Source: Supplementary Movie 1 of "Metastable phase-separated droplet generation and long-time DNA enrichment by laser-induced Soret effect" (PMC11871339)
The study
The authors focus an infrared laser on a water-based mixture of two polymers, dextran (DEX) and polyethylene glycol (PEG), to test whether a local temperature gradient, which can move molecules (the Soret effect), can be used to control liquid-liquid phase separation. There are no cells.

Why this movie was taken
It is part of the basic description of the method. The sample is the upper, PEG-rich phase taken from a separated mixture of 6 wt.% DEX and 2.6 wt.% PEG with lambda DNA (29 ng/µL), so its composition lies on the boundary between one and two phases. It is held in an 85 µm thick chamber. A 1064 nm laser is absorbed by an indium tin oxide coating on the glass and heats the spot by about 10 K. The laser is on for 10 min, and filming continues after it is switched off. Single panel, phase contrast (grey, no fluorescent channel shown). Field 169 µm on each side; playback 10X. No clock or laser on/off mark is visible in the first and last frames, so the exact switching times are unsure.

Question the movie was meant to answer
What, if anything, changes in the mixture at and around the laser spot during irradiation and afterwards?

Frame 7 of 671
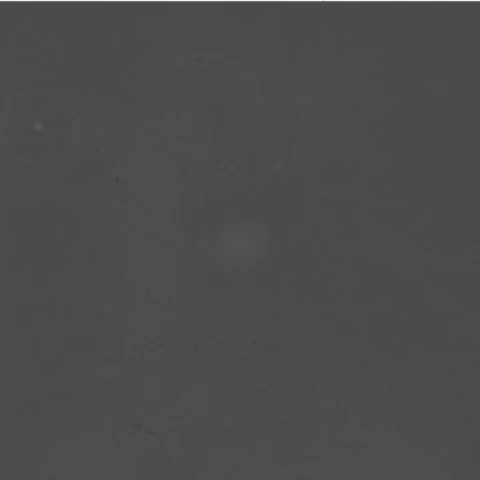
The system is a crowded aqueous solution of two polymers, PEG and dextran, plus a little long lambda DNA. Above a threshold concentration PEG and dextran demix into a PEG-rich and a dextran-rich phase. This sample is the PEG-rich phase drawn off at equilibrium, so it should be uniform yet sit right on the boundary, where a small local rise in dextran or PEG could tip it into droplets. The experiment probes whether a warm spot can do that by driving the polymers along a temperature gradient. In other PEG solutions, PEG drifts toward the cold, and the PEG gradient this leaves can push DNA and other large solutes toward the heat; dextran might follow here.

Heating has probably just begun. A faint, diffuse pale patch, roughly 15–20 µm wide, is absent up to frame 5 and present here, with a slightly darker zone around it. Phase contrast reports refractive index, and so sudden a change over this distance fits warmed, less dense solution. In companion movies of these polymers a similar patch comes and goes abruptly during laser irradiation. Early PEG depletion may contribute, but a static optical background is ruled out. Otherwise the mixture is still one phase, with a nearly even background and no sharp-edged droplet. The scattered specks are probably debris.

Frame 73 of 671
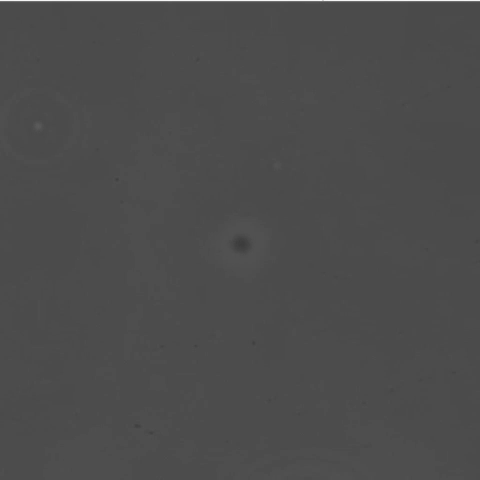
The mixture is now building a denser core at the heated spot, most likely dextran gathering where PEG is being driven out. The pale patch first loses its bright centre; a faint dark core appears there by about frame 29, then deepens and widens steadily to about 7 µm. In standard (positive) phase contrast, darker means higher refractive index, opposite to what warming or PEG loss alone would give, so another solute is probably accumulating. Dextran is the likeliest bulk; lambda DNA may join it, but this view cannot identify either.

Heat should spread across a chamber this thin in well under a second, and the pale patch indeed appeared at once, so the gradual growth of the core points to slower polymer transport. Warmth by itself is a poor explanation for the demixing: in companion movies of the same polymers, irradiation fades existing small droplets and can make one disappear, so heating seems to favour mixing. The core therefore probably needs a local change in composition.

Only one core forms, with no scattered droplets, so the change is local. Its edge is still soft: it could be a concentrated gradient or a young, out-of-focus dextran-rich droplet.

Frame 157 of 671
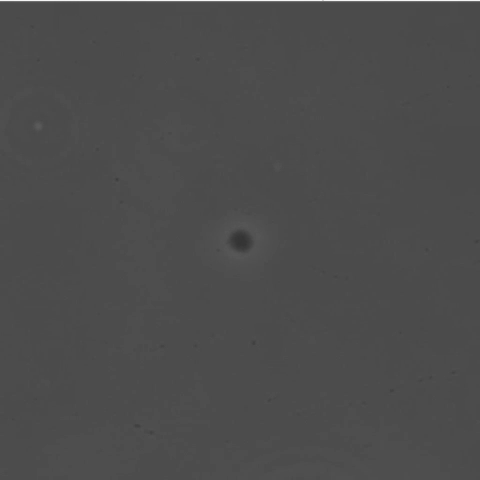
The core is now probably a true dextran-rich droplet, growing as dextran keeps arriving from the surrounding PEG-rich solution. It widens gradually from about 7 to 8.5–9 µm, roughly doubling in volume if it is spherical. Its centre darkens until about frame 145 and then levels off while the outline goes on widening. Its contrast is also less peaked at the centre and its rim is steeper. All this is expected when local composition crosses the phase boundary, an interface forms and the inside approaches the composition of the coexisting dextran-rich phase. That weakens the smooth-gradient reading, although a shift in focus could also sharpen the rim.

The droplet stays nearly round and close to its original site, consistent with interfacial tension shaping it while the warm spot holds it there. No other droplets appear or merge with it, so growth is probably fed by molecular transport, with the rest of the mixture staying in one phase. The pale surround has brightened beside the rim, but phase-contrast halo contributes there, so this does not measure PEG depletion.

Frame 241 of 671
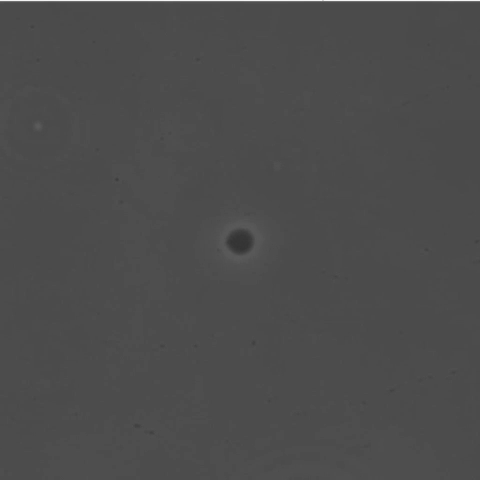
The dextran-rich droplet is still growing, and it now behaves more clearly as a separate phase: new material enlarges it rather than making its centre much denser. It widens from about 8.5–9 to 9.5–10 µm, while its interior becomes evenly dark and its rim sharper. That is expected once the inside nears the composition that coexists with the PEG-rich solution, although phase contrast is not a linear concentration gauge.

The diameter increases more slowly than before, but if the droplet is spherical, the volume gained is similar to the previous interval. Supply has therefore probably not run out. A continuing temperature gradient could keep expelling PEG and drawing dextran in, and the persistent growth suggests the laser is still on.

The droplet remains alone and at the same site. Its slightly pointed flank might reflect an attached particle or contact with the glass, because tension between these phases is typically very low.

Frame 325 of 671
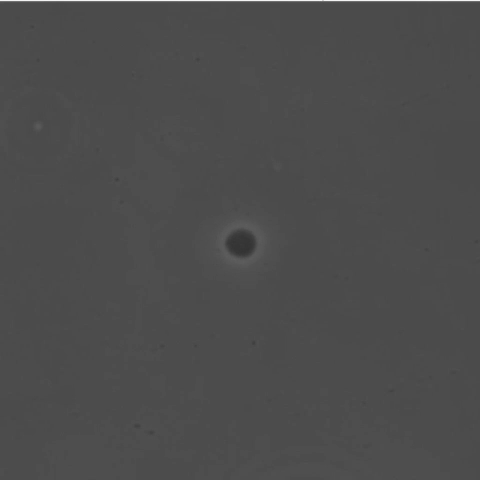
The dextran-rich droplet keeps growing, so polymer exchange still favours it: dextran is probably still arriving as PEG is excluded. It widens from about 9.5–10 to 10.5–11 µm with an evenly dark interior. Its diameter grows slowly, but the volume gain again roughly matches the previous interval if it is spherical. That suggests a steady supply from the surrounding PEG-rich solution and fits continued heating, though growth alone cannot prove the laser is on. A brief softening of the rim is loss of focus, since the fixed specks fade and return with it, not dissolution.

Partway through, the droplet moves about 1 µm relative to those specks, and its pointed flank becomes rounder. It may have slipped from a weak contact with the glass or a particle, letting interfacial tension round it, although a small drift of the warm spot could also move it. No second droplet appears, so visible phase separation remains confined to this site.

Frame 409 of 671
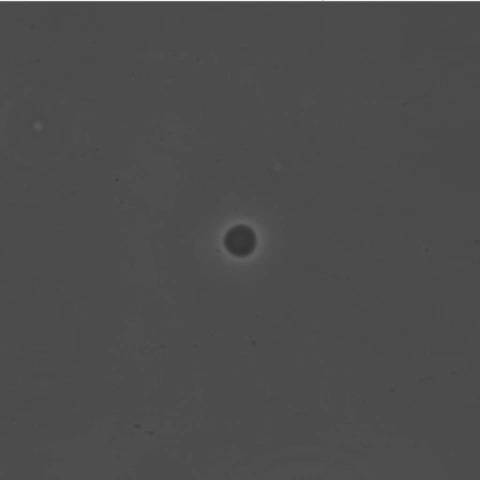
The dextran-rich droplet is still gaining material, so the local imbalance that formed it has not yet reversed. It widens from about 10.5–11 to 11.5–12 µm; if it is spherical, its volume rises by roughly a third, an absolute gain at least similar to the last interval's. Continued heating, with PEG expelled and dextran drawn in, remains the simplest explanation, and nothing visible suggests that the droplet is dissolving.

The droplet also becomes rounder, losing most of its remaining flattening, as its centre shifts by a little under 1 µm relative to the fixed specks. Interfacial tension is probably completing the relaxation that began when the pointed flank loosened, though uneven growth could contribute. Its middle now looks slightly paler than its edge. Phase contrast commonly produces this shading in larger objects, so it is not good evidence of a PEG-filled or hollow core. The droplet still has no visible neighbours.

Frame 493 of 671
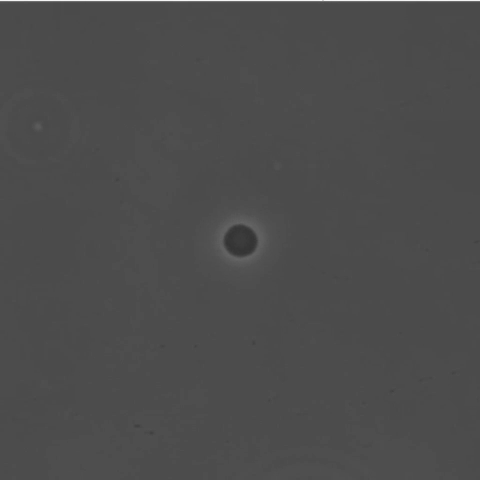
The dextran-rich droplet is still gaining a little material, but its growth is slowing, so polymer exchange with the PEG-rich solution may be nearing balance. It widens from about 11.5 to 12 µm; if it is spherical, its volume rises by only about a tenth, less than in the previous interval. Dextran nearby may be running low, or PEG expulsion may be approaching a balance with its diffusion back. A droplet thickening or spreading on the glass would also change the apparent rate, since its height is hidden.

The droplet shows no sign of dissolving: its interior stays dark and its rim sharp. The broad pale surround also persists, which favours continued heating, although phase-contrast halo contributes.

Midway, the droplet stretches sideways by almost 1 µm, then largely rounds up again. Weak interfacial tension would allow a small pull from a glass contact, flow or uneven growth to deform it, so the relaxation noted earlier was not final.

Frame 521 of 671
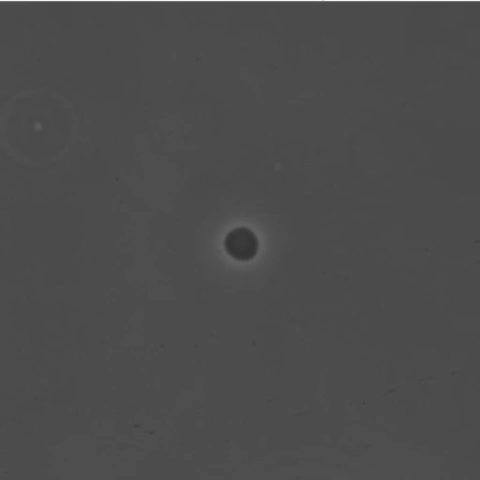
The dextran-rich droplet persists as a separate phase, but it is now shifting within its surroundings rather than visibly growing. Its diameter stays near 12 µm. This interval is short enough that growth at the last slow rate would be hard to detect, so I cannot say that polymer exchange has reached balance.

The droplet stays put at first, then from about frame 507 creeps roughly 1.2 µm while the fixed specks do not move, and its outline becomes slightly lopsided. A slow, one-way shift with mild distortion suggests a gentle pull, perhaps from partial release of a glass contact, weak flow or a small drift of the warm spot. The focused beam might also tug on the droplet directly, since infrared optical tweezers can move dextran-rich droplets of this size [PMC4390863]. The low interfacial tension would let the rim yield.

Loss of heating is an unlikely cause. The solution up to about 20 µm from the spot changed abruptly when heating began, and no reverse step occurs here; the sharp rim and dark interior also give no sign of dissolution. The brightest part of the surround moves with the droplet, so it is probably phase-contrast halo and says little about heating.

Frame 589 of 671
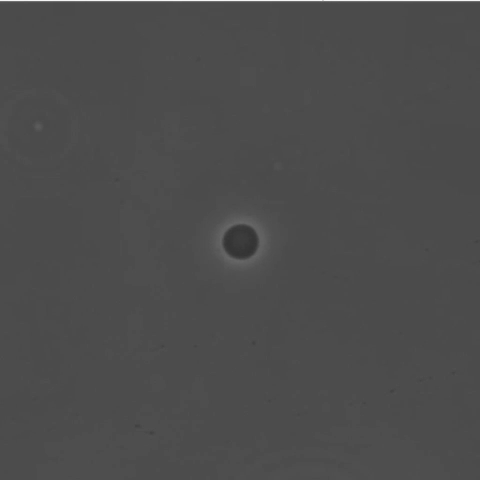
The dextran-rich droplet is growing again, so polymer exchange with the PEG-rich solution still favours it. It widens gradually from about 12 to 12.7–12.9 µm; if it is spherical, its volume rises by roughly a quarter. That corrects my earlier suggestion that exchange was nearing balance: the slowdown may have been a temporary change in supply, or a change in hidden height that the outline missed.

The droplet also loses its lopsided shape and becomes nearly circular by about frame 566, while its centre moves another 0.8 µm or so relative to the fixed specks and then settles. Interfacial tension is probably rounding it after the pull weakened or a glass contact slipped. Spreading on the glass could also widen it, but the steady increase with an evenly dark interior more simply fits continued dextran gain.

This renewed growth suggests that heating is still driving PEG out and dextran in, and nothing yet indicates dissolution after switch-off. No second droplet has formed.

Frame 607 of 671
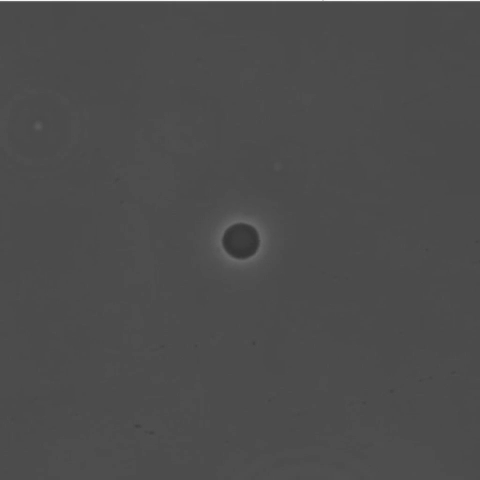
The dextran-rich droplet is still taking up a little material, and nothing shows that the exchange with the PEG-rich solution has reversed. It widens from about 12.8 to 13.2–13.4 µm, mostly along one axis, while the other axis barely changes. If its hidden height follows the outline, its volume rises by somewhat less than a tenth, close to the rate of the previous interval. The change is small, so slight spreading or stretching on the glass could account for part of it.

The outline also loses some of its near-perfect roundness, becoming slightly angular with a faint point on one flank, while the centre hardly moves. Weak interfacial tension would let a local contact with the glass or a particle hold the rim there, much as with the earlier pointed flank.

The rim stays sharp and the interior dark, so there is no visible onset of dissolution. The laser is probably still on: the start of heating changed the surrounding solution abruptly, and no matching reversal is seen here.

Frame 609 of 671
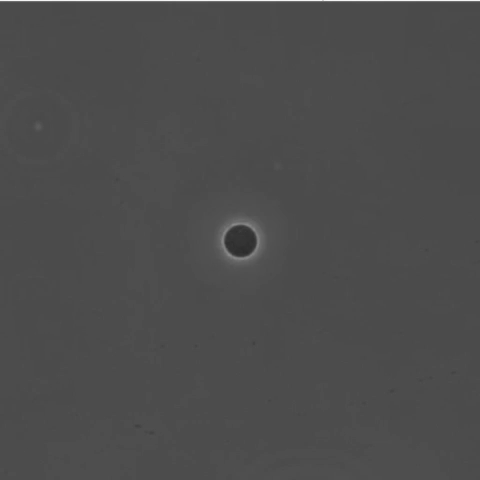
The heating has probably just been switched off, and the dextran-rich droplet is responding to the loss of the temperature gradient. The droplet changes abruptly between frames 607 and 609: its outline shrinks by about 12%, from about 13.3 to 11.7 µm, its angular flank becomes circular, its interior darkens and its rim sharpens. The solution 13–20 µm from the centre brightens in the same step, reversing the darkening that came with the pale patch at frame 7. The two steps are about 600 frames apart, which matches ten minutes of heating at one frame per second.

Heat should leave this thin chamber much faster than polymers can redistribute. The droplet may therefore have rounded up, becoming narrower but taller, as a heat-driven flow or stress that flattened it stopped. Loss of the warm solution's lens effect could also change its apparent size and sharpness. In a companion movie of two laser-made droplets being brought together, one droplet widens and blurs within a few frames, apparently as the laser comes on, then abruptly sharpens again. The narrowing is thus more likely a response to losing the laser than a loss of dextran, and the darker, crisper droplet argues against sudden dissolution.

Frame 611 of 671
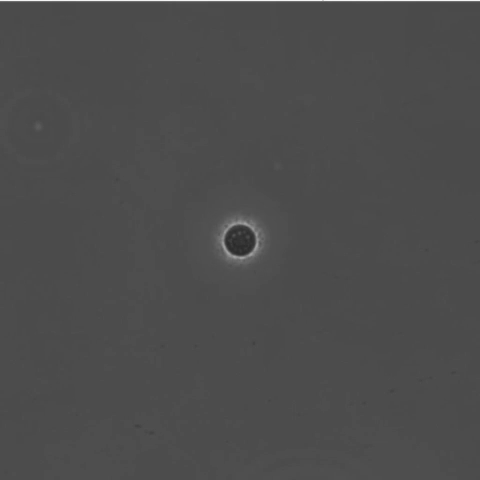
Both phases now appear to be demixing a second time, which strongly supports the laser having just been switched off. Within about two frames, the dextran-rich droplet fills with roughly ten pale specks, about 1 µm across, which are probably PEG-rich. Small dark specks, probably dextran-rich, appear in the solution within about 3 µm of its rim.

The inside and the surround had probably adjusted to the warm spot. Cooling happens faster than the polymers can diffuse over the whole droplet, so both are left supersaturated and shed the minority phase locally. In other PEG–dextran mixtures, cooling commonly widens the two-phase region, which would fit this. Over a micrometre or so, diffusion is fast enough for such prompt nucleation.

Some pale specks may lie above or below the droplet rather than inside it. The main droplet stays round and narrows only slightly, so it is not visibly dissolving. Switch-off therefore does more than the rounding I described earlier.

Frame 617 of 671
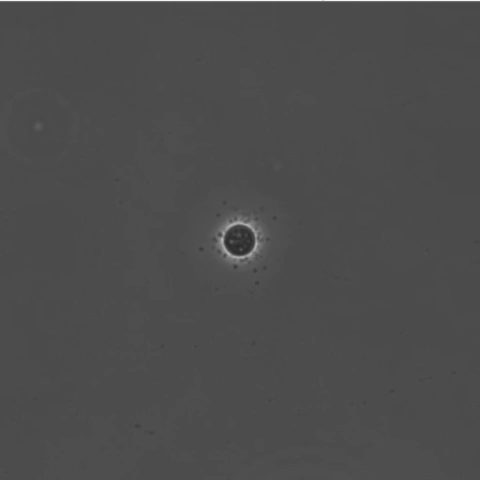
The second demixing now spreads outward through the surrounding solution, so the dextran-rich zone built during heating probably reaches well beyond the main droplet. Dark, probably dextran-rich satellites first multiply around the rim, then appear farther out. They now lie up to about 10–14 µm from the rim, well past the roughly 3 µm shell I noted earlier, and the clearest outer ones have grown to about 1–1.5 µm. Many of those near the rim stay smaller, perhaps because the main droplet competes for the same dextran, though its halo also obscures them.

Cooling alone could make the solution demix. PEG diffusing back once nothing drives it out could also push the dextran-enriched zone deeper into the two-phase region, which would fit the later outer satellites. The movie cannot separate the two.

Inside the main droplet, the pale PEG-rich specks become fewer and more distinct, suggesting coarsening or fusion, although shifting in depth could contribute. The droplet's outline narrows by only about 1% here, while its rim contrast rises, so it is not visibly dissolving; it may be sharpening its difference from the solution as the two phases separate further.

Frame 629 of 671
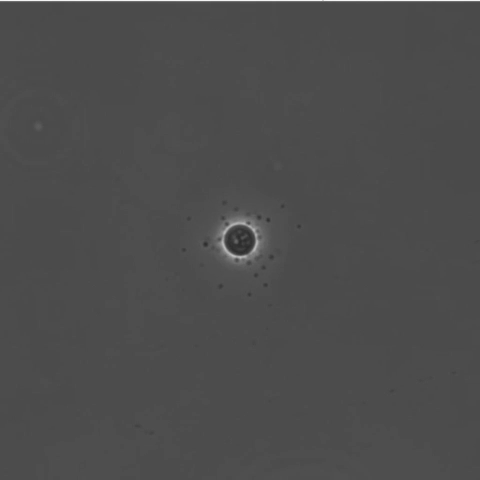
Many dextran-rich satellites are now being drawn back toward the main droplet. Most of the sharper outer ones drift about 1.5–3 µm inward from every side, too coordinated for random motion, while roughly a third of those that can be followed barely move, mainly close to the rim. PEG is probably still depleted at the former hot spot, so the PEG gradient may pull dextran-rich droplets toward its low-PEG end (diffusiophoresis); solid microparticles move down PEG gradients in this way [PMC11194826]. An inward flow as the polymers re-equilibrate could do the same, and the still satellites may be slowed by nearby glass.

New demixing has largely given way to coarsening. The crowd of tiny satellites at the rim thins to fewer, clearer ones, probably by merging with each other or with the main droplet. Outer satellites grow to about 1.5–2 µm, and the faint outermost ones darken up to about 16 µm from the rim. The main droplet changes width by less than 1%, but absorbing satellites this small would barely widen it.

Inside it, the pale PEG-rich specks gather into larger, irregular central patches, leaving the periphery clear. PEG-rich solution is the lighter phase, so the specks may be rising to the droplet's top and fusing, while those near the edge may have escaped.

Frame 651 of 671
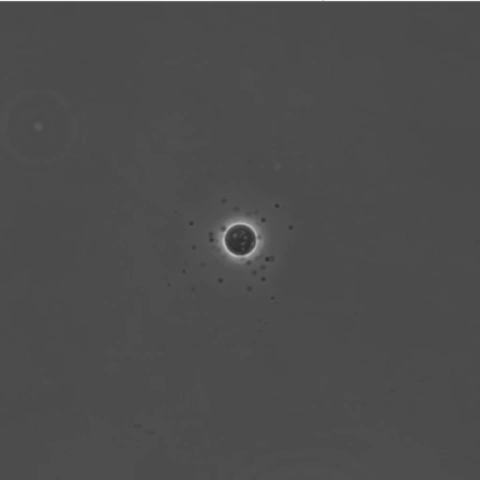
Many dextran-rich satellites are still being drawn toward the main droplet, but more slowly, so the gradient left by heating is probably fading. Those that move shift about 1–3 µm inward, from most sides, in nearly twice the time of the previous interval; several blurred ones and many near the rim stay still. Slowing would fit either PEG diffusing back into its depleted zone, which weakens diffusiophoresis, or a dying inward flow.

The drift brings satellites together: two near the rim touch at frame 647 and are one larger spot by 649, probably by coalescence. Other close pairs stay distinct, with one member sharp and one blurred, so they may lie at different depths. One satellite reaches the rim at frame 649 and is gone by 651, probably absorbed. Fainter ones appear more than 20 µm out.

Inside, the PEG-rich specks first coarsen: their number falls from about eight to four by frame 641 as one grows into an inclusion about 2 µm wide, supporting fusion. It then vanishes between frames 649 and 651 while smaller specks remain, so it probably broke out through the interface, although a jump out of focus is possible. The main droplet narrows by about 1% and shows no clear dissolution.

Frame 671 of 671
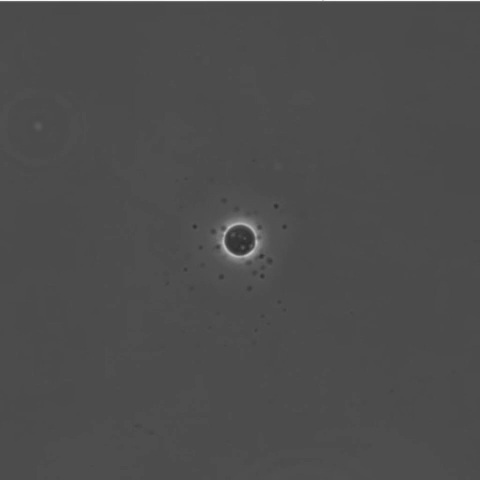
The dextran-rich satellites are still being drawn toward the main droplet, but unevenly, which suggests they lie at different depths. Many sharp ones move about 1–3 µm inward, and at least two reach its rim or halo. Several paler, blurred ones do not move at all, so they have probably stuck to the glass or lie where nearby glass slows motion. Two faint outer satellites drift about 2.5–4 µm away, at least one of them after moving inward before, hinting that flow contributes alongside diffusiophoresis. The close pair at the droplet's flank separates, confirming that its members had not merged.

Faint specks lie roughly 25–30 µm from the rim. Inside, two neighbouring pale PEG-rich specks give way to one larger one, probably by fusion.

The main droplet keeps a sharp rim but is now about 6% narrower than just after the probable switch-off, with most of that change in the first ten seconds or so. Its phase-contrast rim has brightened meanwhile, so it may be condensing as it sheds PEG-rich solution, or growing taller; a small loss of dextran cannot be excluded. About a minute after the probable switch-off, demixing has therefore outlasted the heating; whether the droplet eventually dissolves remains unknown.

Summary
PEG and dextran demix above a threshold concentration, and this PEG-rich solution sits at that threshold. Local heating probably drives PEG toward the cold, and the resulting PEG gradient draws dextran toward the heat. Times assume one frame per second: abrupt changes at frames 5–7 and 607–609, probably laser on and off, are about 600 frames apart, matching ten minutes of heating.

The solution is uniform until frame 5; by frame 7 a pale warm patch marks the laser spot. A dark core appears by frame 29 and reaches about 7 µm by frame 73. Its centre stops darkening near frame 145, and by frame 157 it is probably a true dextran-rich droplet. It grows to about 13.3 µm by frame 607, without neighbours.

By frame 609 it narrows to 11.7 µm and sharpens, probably because the laser went off. By frame 611 it holds pale, probably PEG-rich inclusions, and dextran-rich satellites surround it. The satellites spread outward by frame 617, then coarsen, many drifting inward. At frame 671 the main droplet persists, about 11 µm wide.

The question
The movie answers this partly. It clearly shows that one dense droplet forms at the heated spot, grows for about ten minutes and remains alone (frames 29–607). After an abrupt change by frame 609, finer demixing appears inside and around it, up to about 30 µm from its rim (frames 611–671). The rest of the field stays visibly uniform.

The movie does not identify the droplet's contents, locate the DNA, or measure PEG depletion or temperature. The Soret mechanism is plausible but untested here. Slow growth favours polymer transport, and in companion movies irradiation fades existing small droplets, so warmth alone is unlikely to cause demixing. Companion samples listed without DNA also form such droplets, so DNA is probably not essential. The minute after switch-off is too short to show whether the droplet eventually dissolves.

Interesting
First, both phases demix again within about three frames of the change at 607–609. Cooling may leave the warm-adapted phases supersaturated, making a droplet within a droplet. I am confident of the event, moderately of the cause; small droplets also appear when irradiation stops in companion movies. Ramping the laser down slowly should suppress it; mapping phase boundaries at both temperatures would test the explanation. Later the largest inclusion, about 2 µm wide, vanishes between frames 649 and 651, probably escaping.

Second, many satellites move inward from frame 617, more slowly later, while others stay still and two faint outer ones drift away near the end. A residual PEG gradient could pull them by diffusiophoresis, or fluid could carry them. The motion is clear, its cause uncertain. Inert tracer beads and labelled PEG could help separate the two.

Third, the droplet's apparent volume grows roughly linearly from frame 73 to 607, with a slow stretch around frames 409–521, then its outline loses about a third of its apparent volume at once. Steady supply, followed by rounding up or loss of a thermal lens, could explain this; a companion droplet widens and blurs, then sharpens, apparently as the laser goes on and off. The outline narrows a further 6% in diameter by frame 671, perhaps as the droplet condenses. I am unsure, because height is hidden; confocal stacks with labelled dextran and DNA would measure true volume and contents.

